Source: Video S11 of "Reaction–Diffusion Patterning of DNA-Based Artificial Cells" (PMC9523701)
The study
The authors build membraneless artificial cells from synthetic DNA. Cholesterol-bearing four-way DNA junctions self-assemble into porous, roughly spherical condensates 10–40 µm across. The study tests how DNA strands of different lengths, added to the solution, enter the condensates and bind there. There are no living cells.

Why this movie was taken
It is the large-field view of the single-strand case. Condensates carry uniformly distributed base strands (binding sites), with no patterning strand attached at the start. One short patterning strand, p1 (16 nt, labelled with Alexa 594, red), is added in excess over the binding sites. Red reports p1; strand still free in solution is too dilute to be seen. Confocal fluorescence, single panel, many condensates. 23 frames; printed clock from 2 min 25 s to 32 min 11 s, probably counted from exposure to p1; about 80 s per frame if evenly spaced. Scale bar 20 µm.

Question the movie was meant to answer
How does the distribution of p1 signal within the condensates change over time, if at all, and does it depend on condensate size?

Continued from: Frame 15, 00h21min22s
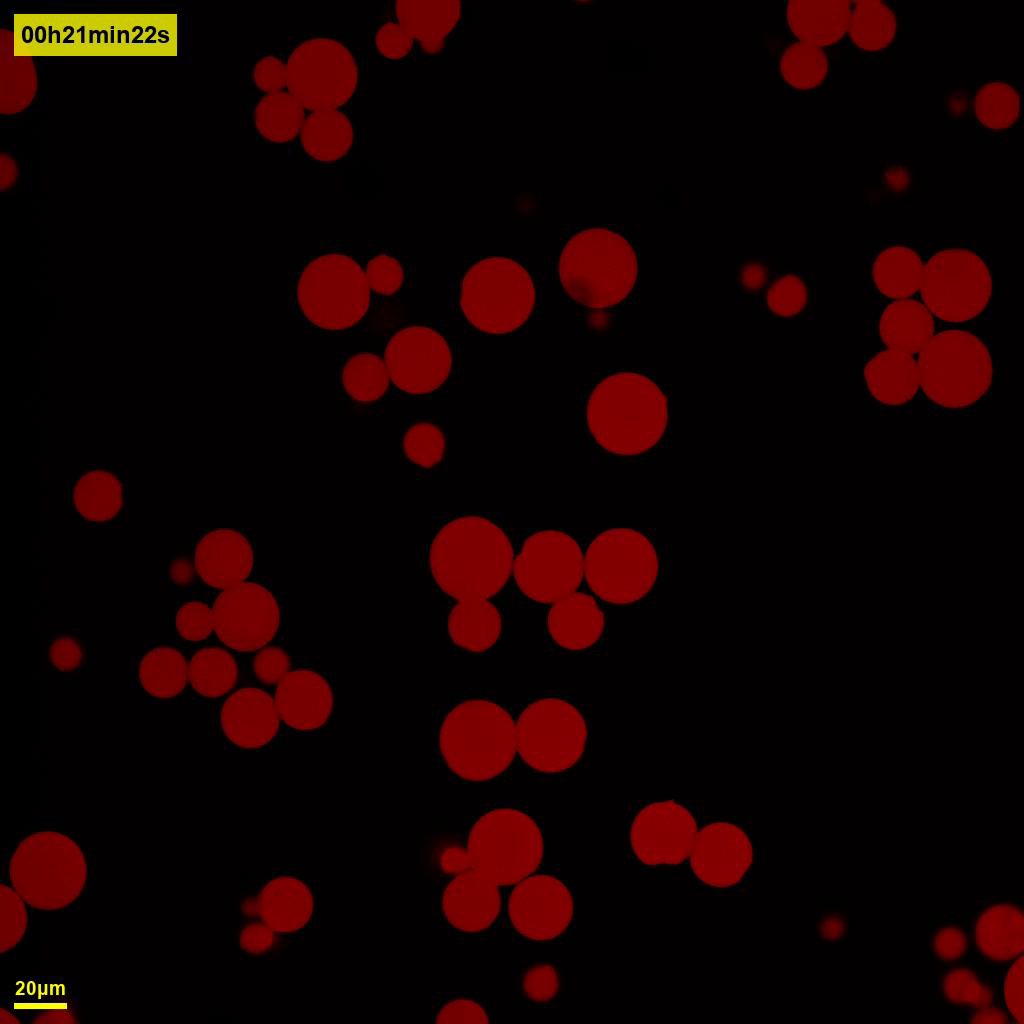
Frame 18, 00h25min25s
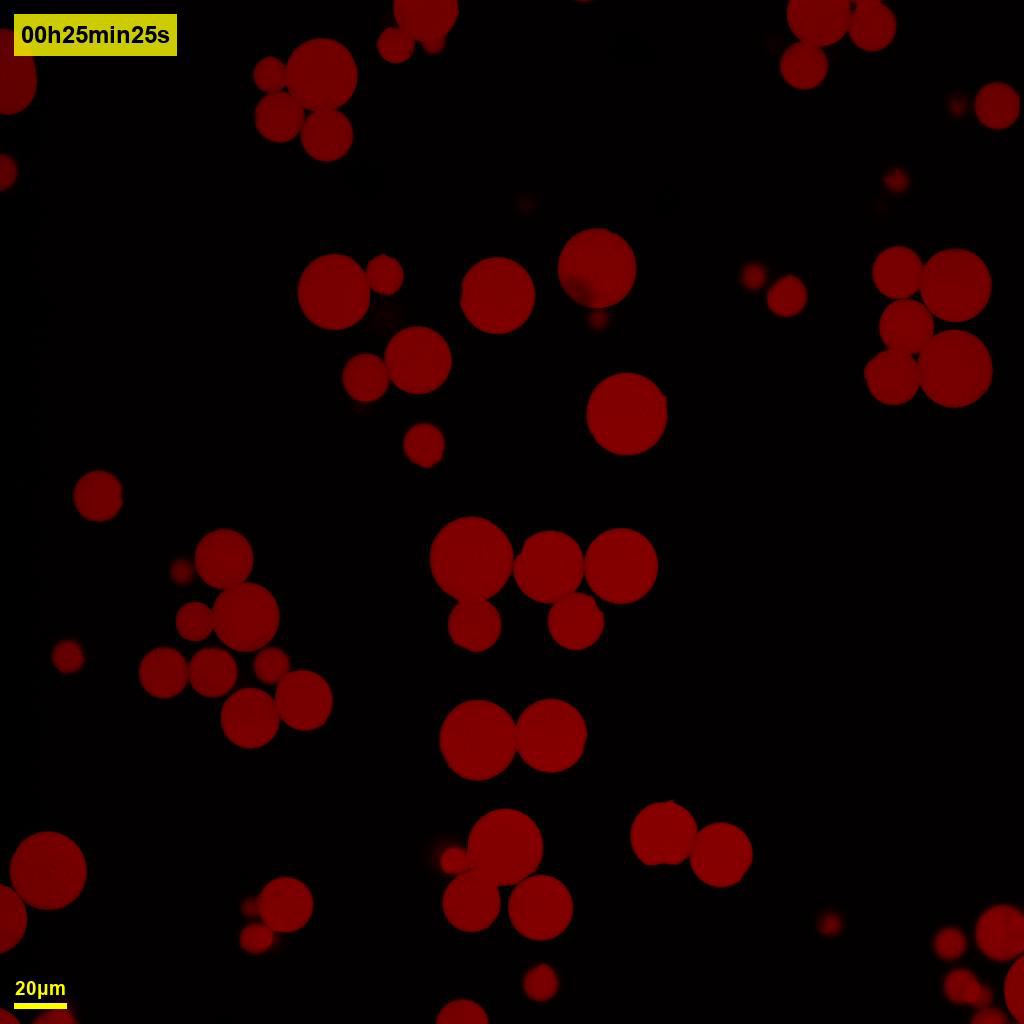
The artificial cells remain at their filled endpoint: p1 is still evenly distributed in large and small condensates alike, with no new gradient over these four minutes. Average brightness is steady to within 1%, and individual condensates change by no more than about 2%. The flat profile has now lasted about eight minutes since the last cores closed, so it looks like a stable bound state rather than a pause in uptake. Base strands probably hold p1 with little net loss, since any strand that unbinds can rebind or be replaced from the excess in solution.

The DNA networks also keep their diameters and their separate outlines at contacts, so loading with p1 causes no visible swelling or merging. The lower cluster, which had pivoted earlier, now holds its position, while a few small loose condensates drift by only about 1 µm without changing their labelling. The dim edge patch beside the small neighbour is unchanged, leaving its cause unresolved.

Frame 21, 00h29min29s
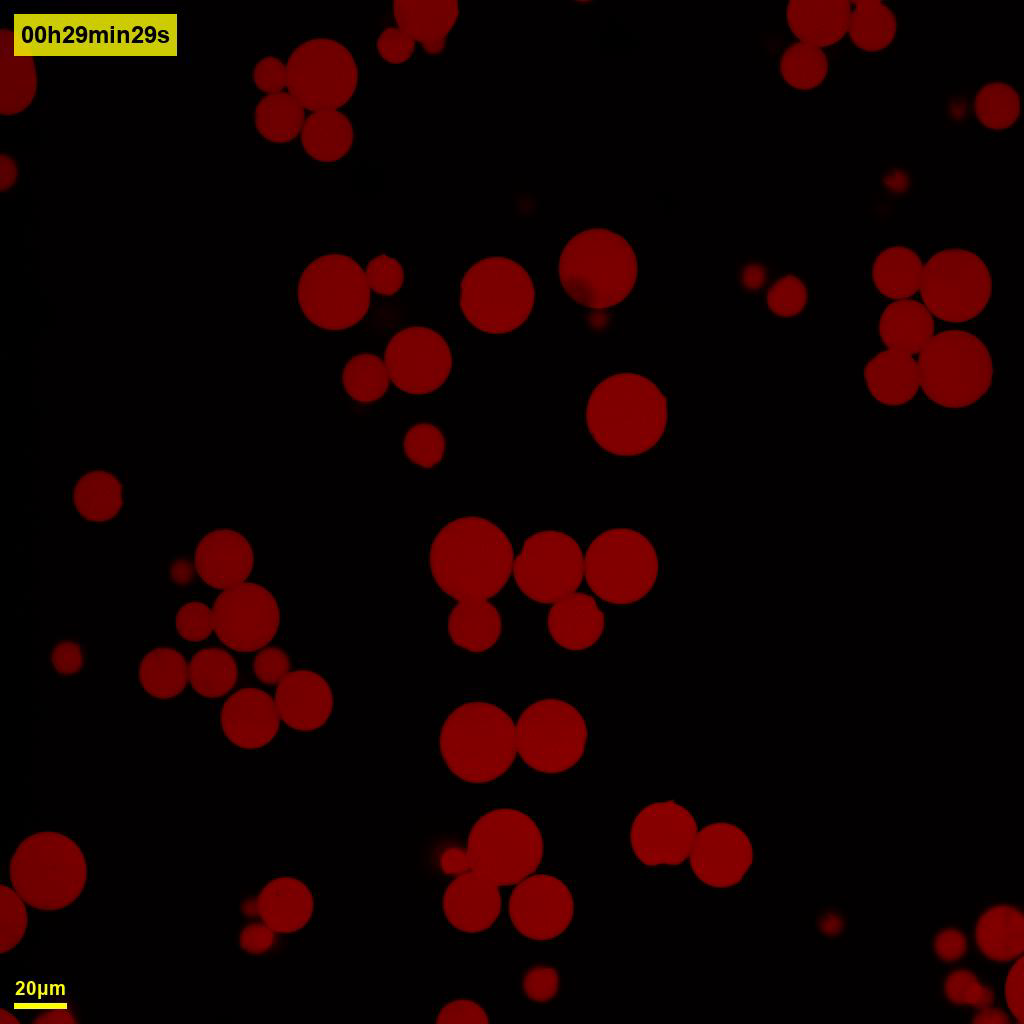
The artificial cells hold their filled state: p1 stays evenly distributed in large and small condensates, with no new core or shell over these four minutes. Average brightness falls by about 1%: several small or left-hand condensates dim by 2–3%, while others do not change. Slight bleaching, focus drift or both could do this without p1 leaving. The flat profile has now lasted about twelve minutes, longer than most large condensates took to fill after the first frame, so slow uptake still in progress is unlikely. p1 has probably paired with nearly all accessible base strands, with excess p1 replacing any that leave.

The condensates in the left-hand cluster are somewhat dimmer than those in the central row, yet just as flat inside. This difference follows position more than size, so uneven illumination or detection probably explains it better than incomplete filling, although site density could vary.

The DNA networks keep their diameters and separate outlines. The left member of the pair below the row shifts by only about 1 µm while still touching its neighbour, probably through gentle flow or settling. The dim edge patch persists unexplained.

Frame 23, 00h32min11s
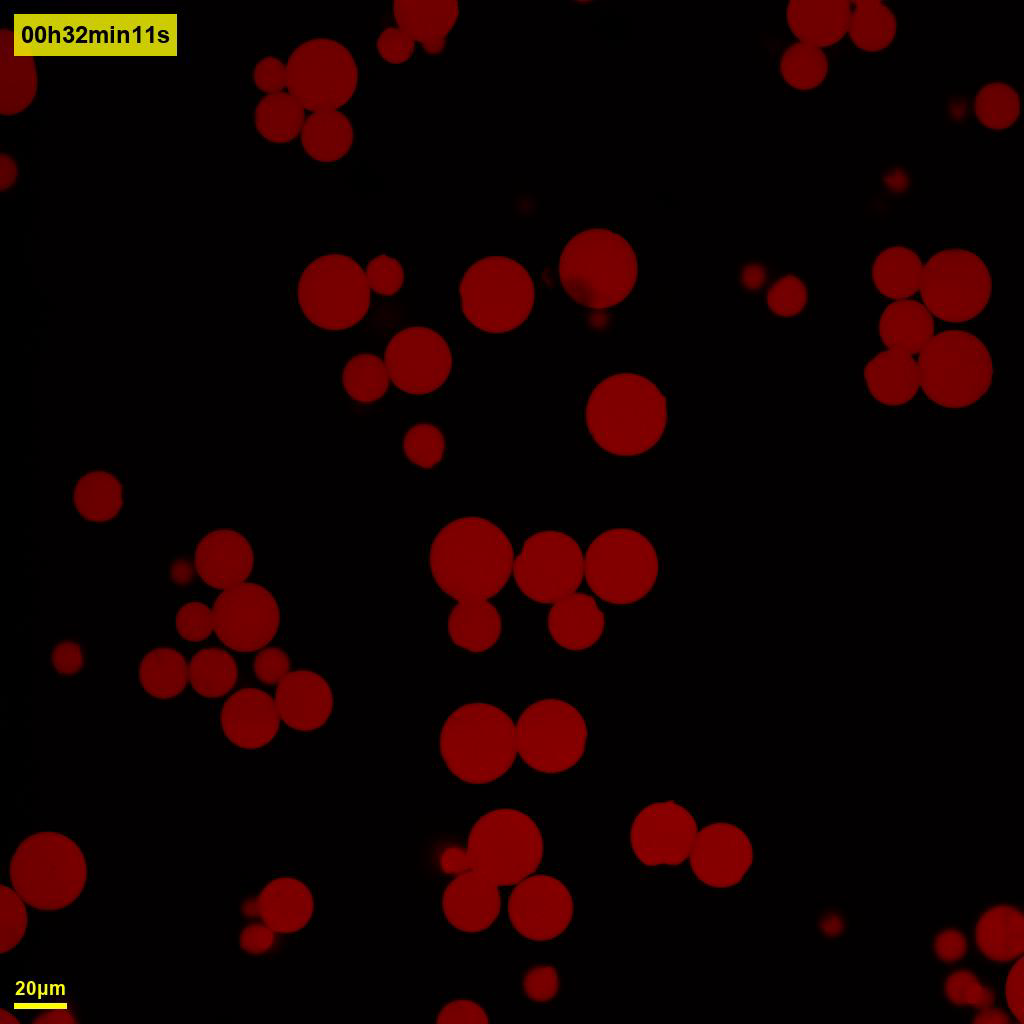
The artificial cells end the movie filled and stable: p1 remains evenly distributed in large and small condensates alike, with average brightness changing by less than 1% and no new gradient over the last 160 seconds. The plateau has now lasted about 15 minutes. DNA networks keep their diameters and separate outlines, and the lower cluster shifts by less than 1 µm.

Across the movie, p1 went from a shell to a uniform fill. Size affected mainly the timing, along with contacts and probably local supply, while the final pattern was the same. In free solution, a strand this short would be expected to diffuse across about 15 µm within seconds, so filling over many minutes supports repeated capture by base strands, perhaps with some hindrance from the pores. With one strand in excess, the front therefore leaves no lasting pattern. A competing second strand would not be enough to keep one: in the companion three-strand movie, the labelled longer strand forms a shell but then displaces p1 and fills the condensates by about 85 minutes. Shells persist for almost nine hours in the companion movie where a stop strand is added; in a similar system such a strand works by capturing the free strands (PMC11583213). The dim edge patch remains unexplained.

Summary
These artificial cells are porous DNA networks without a membrane. p1 enters from solution and pairs with base strands, so it apparently moves deeper only as outer sites fill, producing a reaction-diffusion front. At 2 min 25 s, p1 formed shells around unlabelled cores in large condensates, while some of the smallest were nearly filled. The front then moved inward at roughly 1–2 µm per 80 seconds and faster as cores closed, while outer zones levelled off in brightness. Condensates 17–22 µm across reached 90% of their final centre signal between about 6 and 9 min, and those above 25 µm between about 10 and 16 min. The last cores closed by about 17 min. p1 then stayed evenly distributed until 32 min 11 s, with average brightness steady to within about 1%, consistent with near-saturation of accessible sites by excess p1. The condensates kept their diameters to within about 2% and their separate outlines, so loading caused no visible swelling or merging. This differs from another DNA condensate, in which a binding strand also entered as a front but swelled the network about fourfold in volume (PMC12373509). The slow filling probably reflects repeated capture by base strands, perhaps with pore hindrance.

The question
P1 changes from a peripheral shell to a uniform fill, then stays uniform. Size affects how long filling takes, but not the final pattern: fill time rises with diameter (rank correlation 0.78 in 32 condensates), and the largest member of the central row is among the last. Size is not the only influence, because similar-sized condensates differ by several minutes. The movie answers the distribution question clearly: 2 min 25 s shows shells, 6 min 29 s shrinking cores, 13 min 15 s near-completion, and 25 min 25 s and 32 min 11 s the plateau. It answers the size question clearly for the endpoint but only partly for the rate, since section height, contacts and local p1 supply vary. The start of uptake was not recorded.

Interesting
Contacts skew filling. At 2 min 25 s the shell toward most touching neighbours has well under half its open-side brightness, and at 6 min 29 s most residual cores in touching condensates lie 1–4 µm off centre toward neighbours, against less than 1 µm in most isolated ones. Adhesion probably blocks or shares p1 entry. I am confident about the skew, but not that contact delays completion overall, since only four fully visible isolated condensates could be timed. Tracking core position in z-stacks of isolated and paired condensates of equal size would test this.

Early filling comes in groups. One adhering pair, each about 24 µm across, is even at 6 min 29 s, while others that size keep wide cores; its closest single neighbour and the whole right-hand cluster are also early for their size. Condensates with thick shells at the start lie near one another more than chance predicts, and stay ahead. This favours a local difference in p1 arrival over random differences between condensates, though shared section height could also be local. Fewer sites seem less likely, because the pair's final signal is among the highest. Flow-controlled delivery with z-stacks would help.

Adhering networks stay distinct yet movable. Two members of the lower cluster travel 6–7 µm between about 15 and 23 min without merging, suggesting sticky but solid-like networks. The persistence is clear, but the material state is a guess. Photobleaching a labelled network strand at a contact, or micromanipulating pairs, would test exchange and adhesion.

